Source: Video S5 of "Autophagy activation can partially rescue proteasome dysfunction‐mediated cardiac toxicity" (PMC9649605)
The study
The authors use adult Drosophila to test how reduced proteasome activity, by gene knockdown in the heart or by proteasome-inhibiting drugs, affects the heart and the whole animal, and what treatments that activate autophagy do in that setting.

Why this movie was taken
It is a representative recording of heart activity in a fly given the proteasome inhibitor bortezomib (BTZ, 1 µM) in its food. Video S6 is its counterpart, with BTZ plus metformin (1 mM). Young adult flies were dissected to expose the heart and filmed at room temperature in oxygenated artificial hemolymph with a digital camera on a microscope. Single view, ordinary light, no fluorescent marker described. Beat counts in the paper are normalised to 30 s. Frame interval, movie duration and scale are not given; no clock or scale bar is visible in the frames provided.

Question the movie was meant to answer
Does the exposed heart beat in a BTZ-fed fly, and at what rate and with what regularity?

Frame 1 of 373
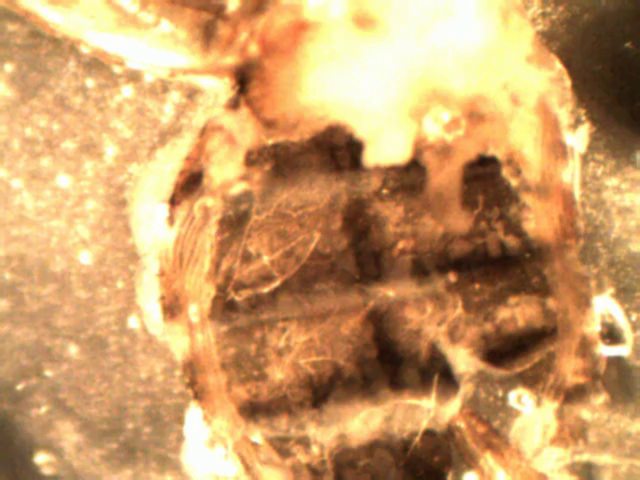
The fly's opened abdomen exposes its heart, a thin muscular tube suspended from the dorsal body wall along the midline. The large bright mass bearing a wing is the thorax, and the dark bars crossing the cavity are probably tergite stripes, so the heart should run at right angles to them, from thorax to abdominal tip. The dark strip midway between the side-wall muscles is its most likely place. Patches of probable fat body and bright branching threads that look like air-filled tracheae lie beside it. In adult flies, paired cardiomyocytes form the tube wall. Their rhythm is myogenic: ion-channel pacemaking and calcium cycling drive actomyosin shortening, narrowing the lumen and pushing hemolymph along, so the heart can keep beating in oxygenated artificial hemolymph after dissection, while alary muscles anchor it and pericardial nephrocytes sit alongside.

This fly ate bortezomib, which blocks the proteasome's catalytic β5 activity. Long-lived, constantly working cardiomyocytes depend on proteasomes to clear damaged and misfolded proteins; their inhibition could plausibly disturb sarcomeres, mitochondria or channel turnover, and thus rate or rhythm. Neither proteasome activity nor protein damage is visible here, so wall motion is the readout.

For now, the strip is broad near the thorax, and a pale transverse band, probably a segment border, crosses it partway back. One frame cannot distinguish contraction, relaxation or arrest; that requires following the wall over time.

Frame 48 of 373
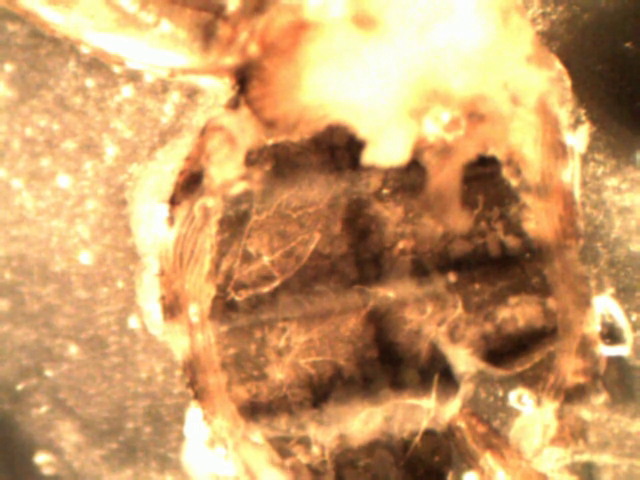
The heart is beating. Three times in this interval, around frames 6, 26 and 41, the flank of the midline strip near the thorax turns crisp, jumps inward and reopens, so the strip narrows there by up to about a fifth. Each contraction is full within one or two frames and over within about three or four, as expected when cardiomyocytes shorten together on a calcium rise and then clear that calcium, letting elastic suspending fibres reopen the lumen.

The whole length of the tube takes part. Behind the transverse band, tissue on both sides is drawn toward the midline, and the rear margin is pulled inward and toward the thorax at nearly the same time, while the side-wall muscles and cuticle do not move. The sheet of tracheae beside the heart is tugged only slightly. A focus change could not make tissue converge from both sides, so this is heart contraction.

Between beats the wall rests in diastole, for longer after the first beat than after the second. Pacemaking and contraction therefore persist in this bortezomib-fed fly, but three beats say little about rhythm, and the frame interval is unknown.

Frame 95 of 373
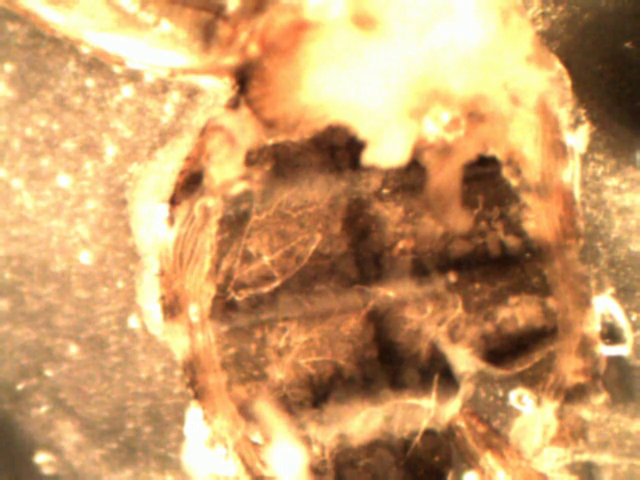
The heart goes on beating, with systoles around frames 51, 64 and 82. The strength of the inward pull barely changes, but the spacing does: the gaps between beats lengthen across the interval, from about 10 to 13 to 18 frames, while each contraction still lasts only about three or four. The variation therefore lies in diastole, the time pacemaker cells take to reach the next threshold, rather than in the contraction itself. In other young fly hearts freed of their nerves, diastolic intervals also vary more than systolic ones (PMC5459509), so this alone does not point to bortezomib. After the last beat the wall stays relaxed to the end.

A second movement begins outside the heart. From about frame 83, a pale, blurred, elongated structure enters at the cavity margin, beyond the probable fat body, and reaches further inward over the next ten frames. It enters as the third systole ends, but no such movement accompanied the first two, and it keeps advancing while the heart is at rest. It is probably loose tissue or an appendage above the heart's focal plane, moved by other muscle or by flow in the bath; its identity is uncertain.

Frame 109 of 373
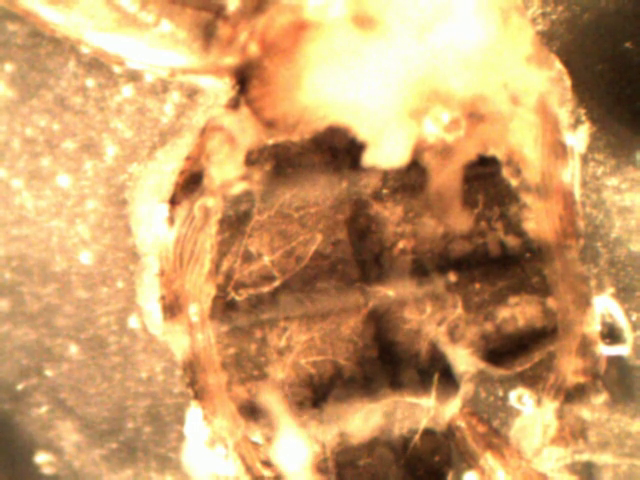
The heart ends a long diastole and contracts. The midline strip stays broad and soft-edged from the start until frame 107, about 24 frames of rest since the previous beat. In the next step the flank near the thorax turns crisp and jumps inward, and it is still drawn in at the end, as shortening cardiomyocytes would pull it. Behind the transverse band, the rear of the tube begins to narrow at about the same moment, within a frame, so the contraction involves the whole heart rather than one segment. Relaxation is not yet seen. The contraction is as strong as the earlier ones, so the long rest reflects a delay in pacemaking rather than weak muscle.

The loose structure at the cavity margin withdraws, stays back briefly, then reaches in again, all before the heart contracts. That reversal, with the heart at rest, favours separate muscle, perhaps gut or a leg, over drift or a cardiac tug. It suggests some other muscle still works in this bortezomib-fed fly, but is not heart output.

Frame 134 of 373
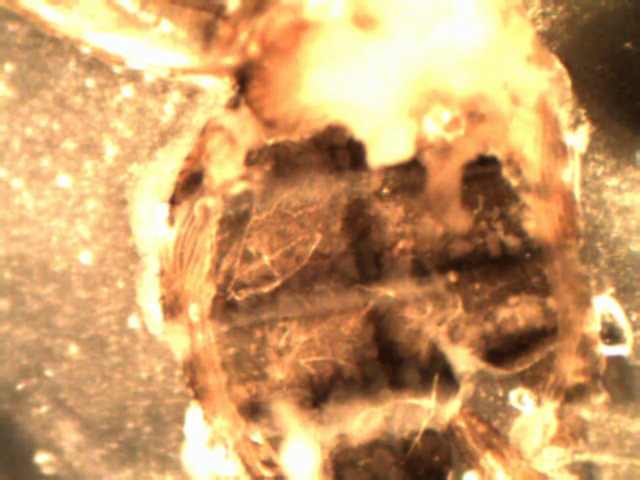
The heart wall relaxes and then rests for an unusually long time. The flank near the thorax, drawn inward at the start, is back at its broad position within two frames, as when calcium returns to the sarcoplasmic reticulum, crossbridges release, and elastic wall and suspending fibres reopen the lumen. The rear of the tube reopens too, over several more frames.

No contraction follows up to the end, about two dozen frames of continuous diastole in which neither the front nor the rear of the tube moves. Earlier rests were mostly shorter, so the pacemaker is firing late or failing to fire. Slowed pacemaker depolarisation or delayed calcium recovery could do this, but dissection stress could too, and nothing here assigns it to bortezomib.

The loose structure moves while the heart is still: it stays extended well after the wall relaxes, dips back, reaches in again, then withdraws at the end. Its movement in the absence of any beat shows that other muscle or bath flow can drive it without the heart.

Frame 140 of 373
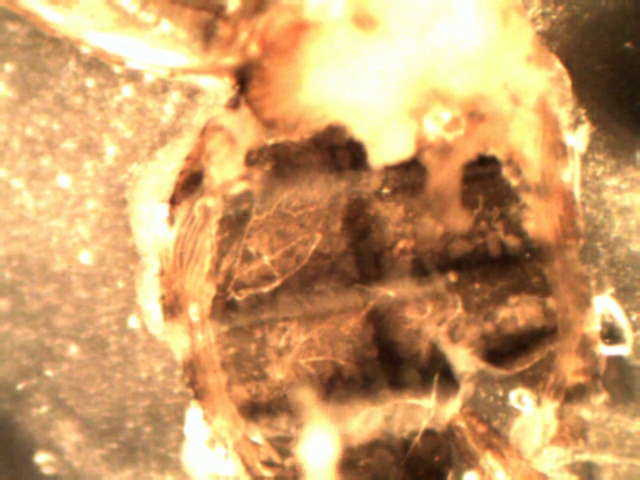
The heart stays in diastole through these consecutive frames. The midline strip keeps both flanks in place, front and rear, and remains as broad as after its last beat, which ended about 30 frames ago. This is now the longest rest so far, against gaps of roughly 10 to 26 frames between earlier beats. The cardiomyocytes are relaxed and the pacemaker has not yet fired; whether bortezomib, dissection or ordinary variability delays it cannot be told from one fly.

The loose structure at the far margin of the cavity stays withdrawn almost throughout, then reaches inward and toward the midline in a single frame step. A rest followed by an abrupt thrust, repeating its earlier advances, fits a quick muscle contraction better than slow drift in the bath. Gut or other abdominal visceral muscle could do this, although its identity remains uncertain. The heart is not contracting when it moves, so the heart does not drive this thrust, and these thrusts should not be counted as heartbeats.

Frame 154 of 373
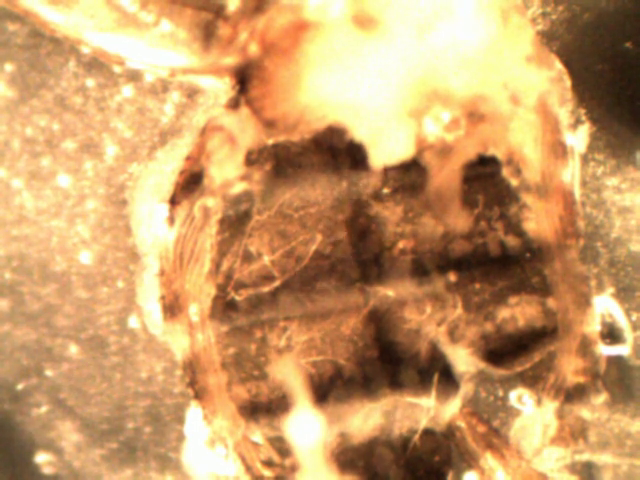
The heart resumes beating after its long rest. The flank near the thorax jumps inward at frame 142, stays drawn in for about three frames, reopens, then contracts again and is still narrowed at the end. The first of these ends a gap of 34 frames from the previous beat; the second follows only about 12 frames later. Both are about as strong as the beats before the pause, so the cardiomyocytes kept their ability to shorten, and it was the signal to contract that was delayed.

The rear of the tube narrows with the front both times, pulling the tissue behind the transverse band toward the midline, and the tracheal sheet beside the heart is tugged slightly. The beat therefore spreads along the whole organ. Such swings between long and short gaps make the rhythm look irregular in this bortezomib-fed fly.

The loose structure advances in stages, holds, dips back briefly, then recovers. This sustained, uneven reach starts before the first of the two contractions and does not follow the wall's in-out-in sequence, so separate visceral or appendage muscle is still more likely than a cardiac tug.

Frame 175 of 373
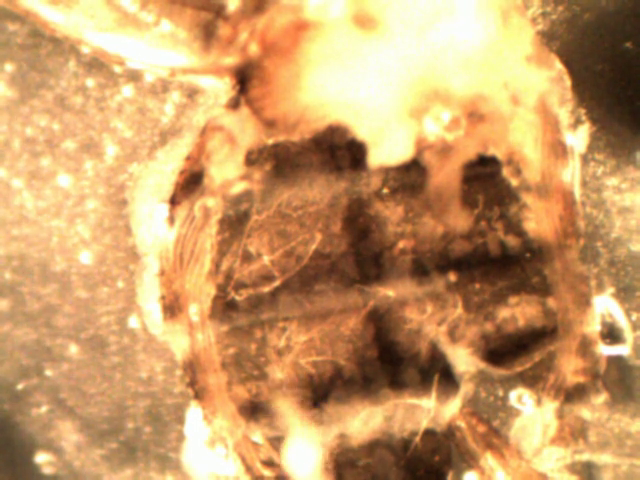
The heart relaxes and then completes another beat. The flank near the thorax, drawn inward at the start, is fully out again within two frames as the cardiomyocytes release tension and suspending fibres reopen the lumen. It jumps inward again at frame 163, only about ten frames after the previous onset, and has reopened by 165. The rear of the tube narrows and refills with it. From then on the strip stays broad to the end.

Three beats have now come at short, fairly even spacing after the long rest, so the pacemaker can still drive the heart at a faster pace in this bortezomib-fed fly. The slow stretch was therefore not a fixed loss of capacity.

The loose structure stays extended through most of the interval, including through this beat, then pulls back abruptly toward the cavity margin about ten frames later, with the heart at rest. A sustained hold followed by fast withdrawal suggests visceral or appendage muscle, although its identity is unknown, and the mismatch in timing argues against the heartbeat driving it.

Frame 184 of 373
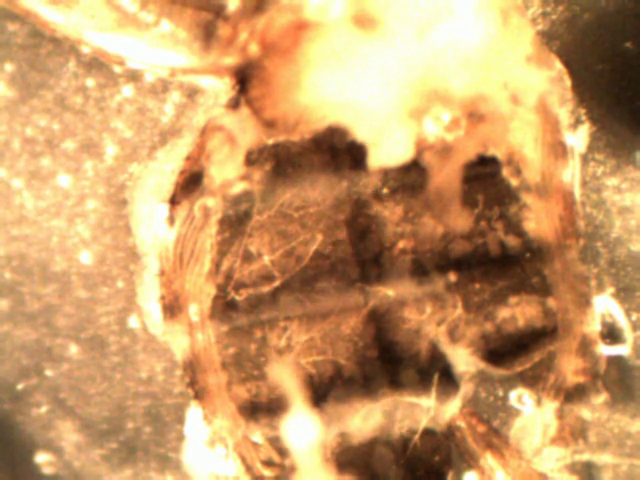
The heart stays relaxed through most of this interval and starts another systole at its very end. The midline strip near the thorax is broad and soft-edged until frame 182. Over the next two frames, its flank turns crisp and is pulled fully inward, as expected if cardiomyocytes shorten together on a calcium rise. The rear of the tube begins to narrow within a frame of the front, and the tracheal sheet beside the heart is drawn slightly toward the midline while the side-wall muscles stay put.

The gap since the previous beat is about 20 frames, roughly twice the two before it, yet the pull is as strong as before. Contraction strength therefore holds while the timing of pacemaking varies in this bortezomib-fed fly. Relaxation has not yet followed.

The loose structure reaches inward again within the first few frames and then holds, well before the wall moves. This order again suggests separate visceral or appendage muscle activity.

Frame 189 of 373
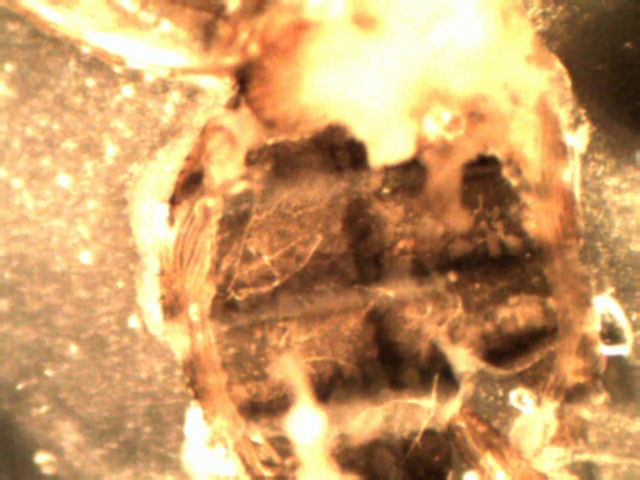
The heart wall near the thorax has relaxed, completing the systole that had just begun. The flank that was crisp and drawn inward softens and moves outward, mostly in the first frame step and fully within two, and the midline tube then stays broad. This fast reopening is expected when cardiomyocytes clear calcium, crossbridges detach, and the elastic wall and suspending fibres pull the lumen open again. The rear of the tube reopens over the same few frames, and the tracheal sheet slips back with it.

Contraction and relaxation therefore both still work in this bortezomib-fed fly. The whole beat takes only about three frames, as did most earlier ones, so systole keeps a nearly constant length while the rests between beats differ several-fold.

The loose structure stays extended and makes one small further reach after the wall has relaxed. Its sustained hold still suggests separate muscle activity.

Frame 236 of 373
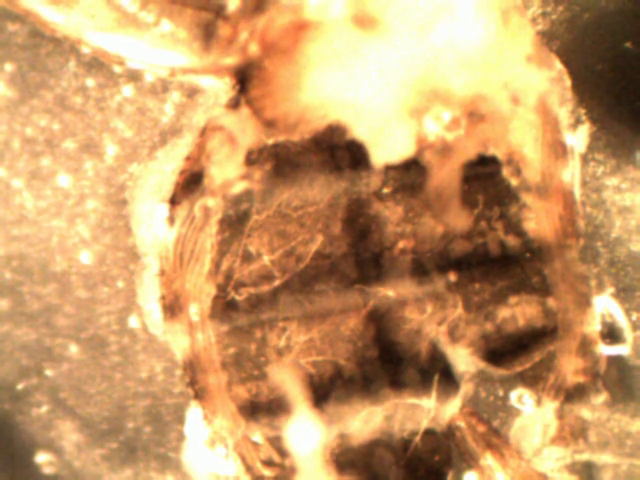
The heart beats three times here, at uneven intervals. The flank near the thorax is pulled inward and released around frames 192, 203 and 232, each time within about three or four frames, and the rear of the tube narrows along with it. The first two beats are about ten frames apart; then the heart rests, wall still and lumen open, for almost 30 frames before the third. Short runs of quicker beats broken by long diastoles are becoming a pattern: the muscle contracts fully whenever it is triggered, but the trigger comes late or fails at intervals. Disturbed pacemaker currents or calcium handling could produce this in a proteasome-inhibited heart, but that is a guess, because channels and calcium are not reported.

The loose structure backs slightly toward the cavity margin early on, then holds still, partly extended, through the long rest and through the last beat. If it is visceral or appendage muscle, it has probably eased a little and kept some tone. The full beat near the end does not move it noticeably, so it still appears independent of the heart.

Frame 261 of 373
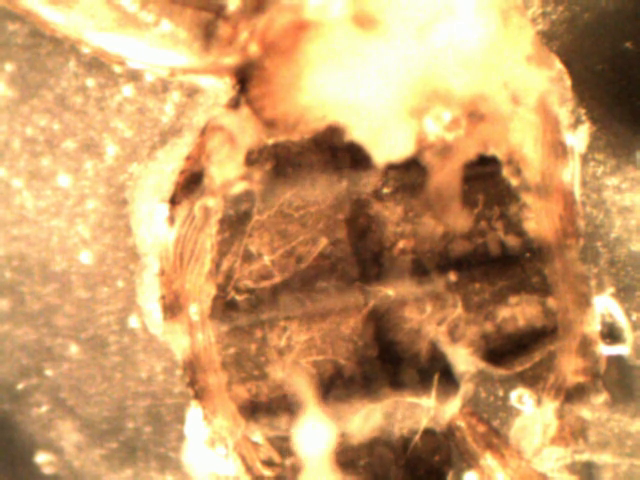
The heart runs through its quickest, most even stretch so far. The flank near the thorax is pulled in around frames 240, 250 and 260, gaps of only eight to ten frames counting from the beat before, and the last of these is still drawn in at the end. The rear of the tube narrows each time too. After the long rest just before, pacemaking has evidently recovered, so this bortezomib-fed heart can still sustain a short regular run.

Neighbouring tissue feels each beat: the sheet carrying the branching tracheae shifts slightly toward the midline while the side-wall muscles and cuticle stay put, as expected if suspending fibres and alary muscles link it to the shortening wall. One tracheal loop has also begun to rest a little nearer the midline between beats, so repeated pulling may be working it loose.

The loose structure withdraws around frame 245, between beats, and reaches back within a few frames. At the last systole its bright base swings toward the midline one frame after the wall moves. A passive tug could explain that swing, but not the earlier withdrawal, which came with the heart at rest.

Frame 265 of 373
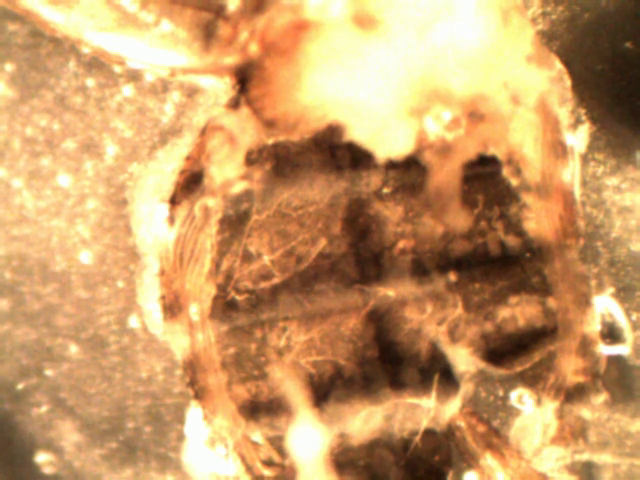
The heart wall near the thorax has relaxed, completing the systole that had just begun. Its flank, crisp and drawn inward at the start, softens and moves outward within a single frame step, and the midline tube then stays broad. Such fast reopening fits cardiomyocytes clearing calcium and releasing their crossbridges, so that elastic wall and suspending fibres pull the lumen open. The rear of the tube reopens as well, while the tracheal loop beside the heart eases back only slightly, staying nearer the midline than before the beat. Contraction and relaxation therefore both persist in this bortezomib-fed fly, and relaxation at least is not visibly slowed from one beat to the next.

The loose structure behaves differently: its inner tip stays nearly in place while its bright base drifts back toward the side wall, continuing after the heart wall has settled. This lag would fit slow elastic recoil after a tug, but separate visceral or appendage muscle activity is at least as likely.

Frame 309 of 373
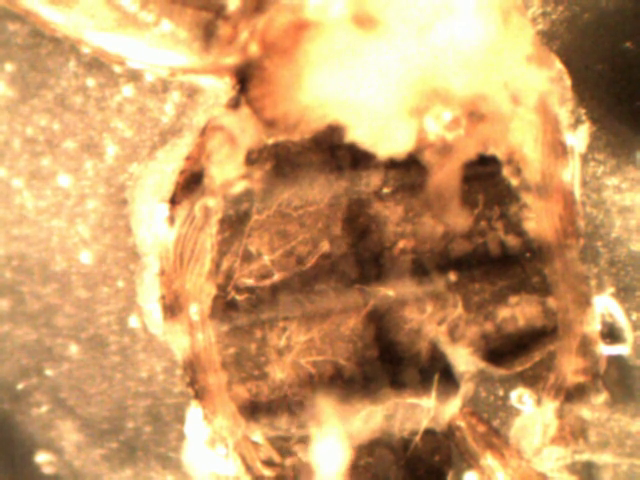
The heart completes three beats here, with onsets around frames 269, 292 and 306. The flank near the thorax is pulled in and released within about three frames each time, and the rear of the tube narrows with it. The spacing swings again: about nine frames after the previous beat, then a rest of more than 20, then about 14. The quick even run has therefore not lasted, and irregular pacemaking returns while the strength of contraction holds.

The tracheal loop beside the heart is jerked toward the midline at each of these beats and slips only partly back, so it now rests clearly nearer the midline. Such ratcheting suggests that its attachment is loosening under repeated pulls, although slow shortening of nearby muscle could add to it. The broader tracheal sheet returns almost fully.

The loose structure draws back, extends again, holds for some 20 frames including one heartbeat, then withdraws as the third beat passes; its bright base swings toward the midline only after the heart wall has relaxed. Repeated reach, hold and withdrawal fits active visceral or appendage muscle, which may at times also be nudged by the heart.

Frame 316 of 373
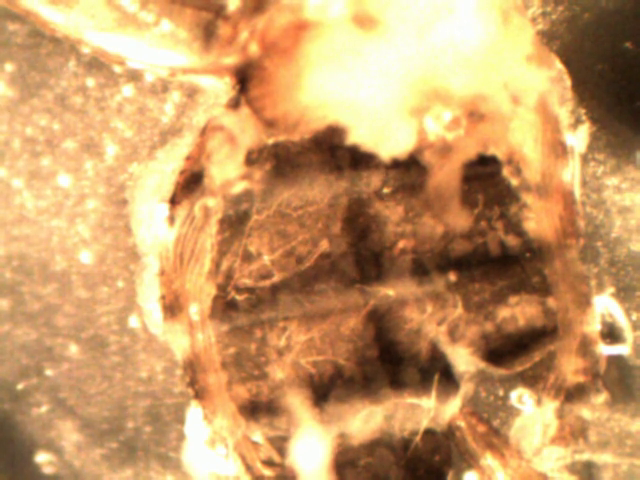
The loose structure beside the heart shows a muscle-like thrust again, while the heart rests between beats. Within two frame steps the structure reaches back into the cavity and its bright base swings from near the midline toward the side wall. The base then eases a little farther outward over the next few frames, and the reach is held to the end. A fast stroke followed by slow settling and a hold fits a quick contraction, probably of visceral or appendage muscle. Elastic rebound from the previous withdrawal could contribute, because this stroke reverses it almost at once.

The midline tube stays broad near the thorax, and its rear keeps its outline, in every frame of this stretch. The cardiomyocytes are relaxed, having finished their last beat just before it began. A rest of this length is shorter than most gaps between earlier beats, so it is an ordinary diastole and not a pause. The tracheal loop stays near the midline, where the recent beats have pulled it.

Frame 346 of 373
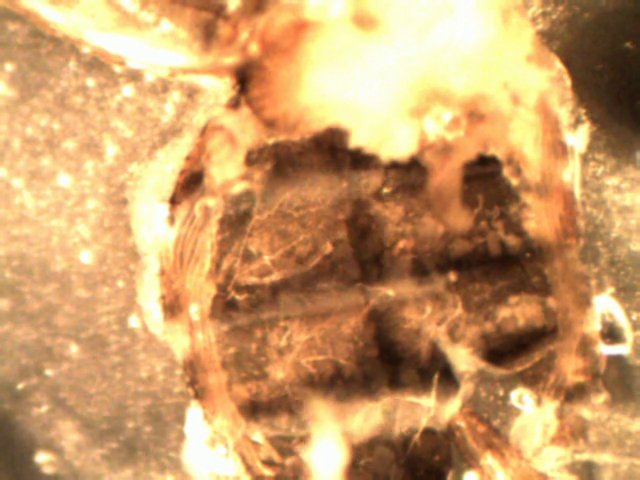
The heart beats once at the start, rests for a long time, and begins another systole at the very end. The flank near the thorax is pulled in at frame 317, held for about three frames and released; it then stays broad and soft-edged for some 25 frames before jumping inward again in the last step. The rear of the tube narrows with both contractions, and the tracheal sheet and loop are drawn toward the midline while the side-wall muscles stay put. The 29-frame gap matches one of the earlier long rests, so such prolonged diastoles recur in this bortezomib-fed fly. During this rest the tracheal loop slides partly back toward the side wall, and the new beat pulls it in again, which fits tissue held near the midline by the heart's own pulling.

The loose structure keeps moving through the rest: it withdraws and reaches back around frames 325 and 340, then withdraws once more about three frames before the heart contracts. Movement that precedes the beat, or occurs without one, cannot be a cardiac tug, so other muscle remains the likelier source.

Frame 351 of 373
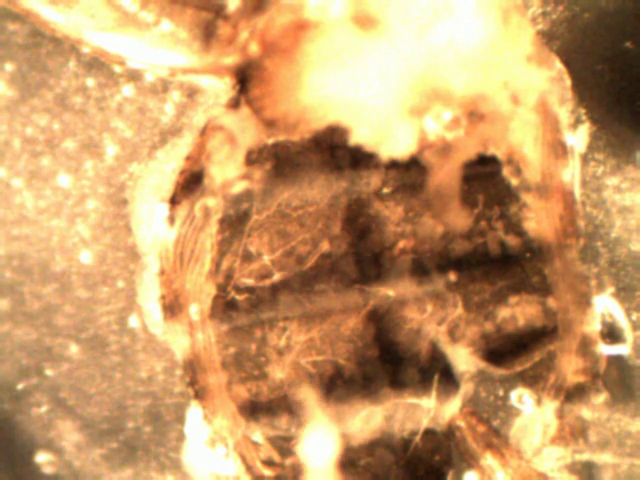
The heart wall near the thorax relaxes, completing the systole that began at the end of the last interval. Its flank stays crisp and largely drawn inward for one more frame, then softens and moves outward mostly within a single frame step, and the midline tube stays broad afterward. A brief hold followed by fast reopening fits cardiomyocytes clearing calcium and releasing crossbridges while elastic suspending fibres pull the lumen open. The tracheal sheet and loop ease back toward the side wall at about the same time, and the rear of the tube reopens too. After the long rest, this beat relaxes as promptly as those in the quick run, so the pause did not leave the muscle sluggish.

The loose structure reaches back into the cavity one frame before the wall reopens, and its bright base then settles farther toward the side wall. The near-coincidence could mean some mechanical coupling, but it withdrew before this beat began and has often moved with the heart at rest, so chance overlap of two separate muscles is more likely.

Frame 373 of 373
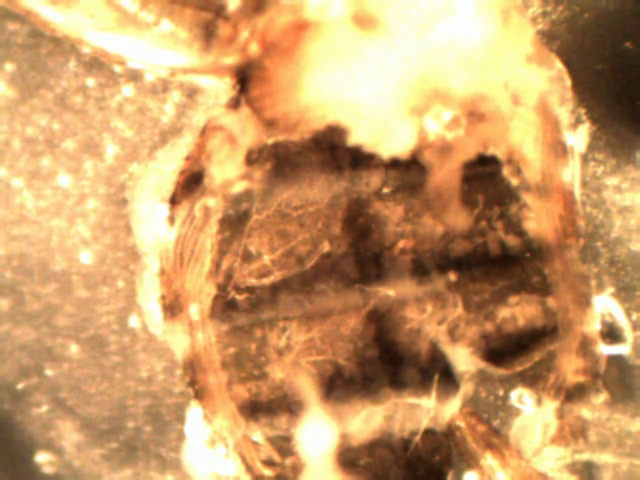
The heart beats twice more before the recording ends. The flank near the thorax is pulled inward and released around frames 356 and 368, each within about three frames, with the rear of the tube narrowing and the tracheal loop jerked toward the midline both times. The gaps, about 10 and 12 frames, return to the shorter spacing seen before. At the last frame the wall is relaxed.

The loose structure creeps slightly farther into the cavity, largely regardless of these beats. Such slow settling could be sustained visceral or appendage muscle tone, or elastic recoil.

Across the movie the heart contracts 24 times along its whole length, with nearly constant strength and duration, but with gaps ranging from 8 to 34 frames. In this bortezomib-fed fly the muscle thus still contracts and relaxes promptly, while the timing of diastole is irregular. In young wild-type hearts prepared this way the rhythm is usually regular (PMC5459509), so the irregularity may be meaningful, but one fly without a matched control cannot assign it to proteasome inhibition, and the unknown frame interval prevents a rate in seconds.

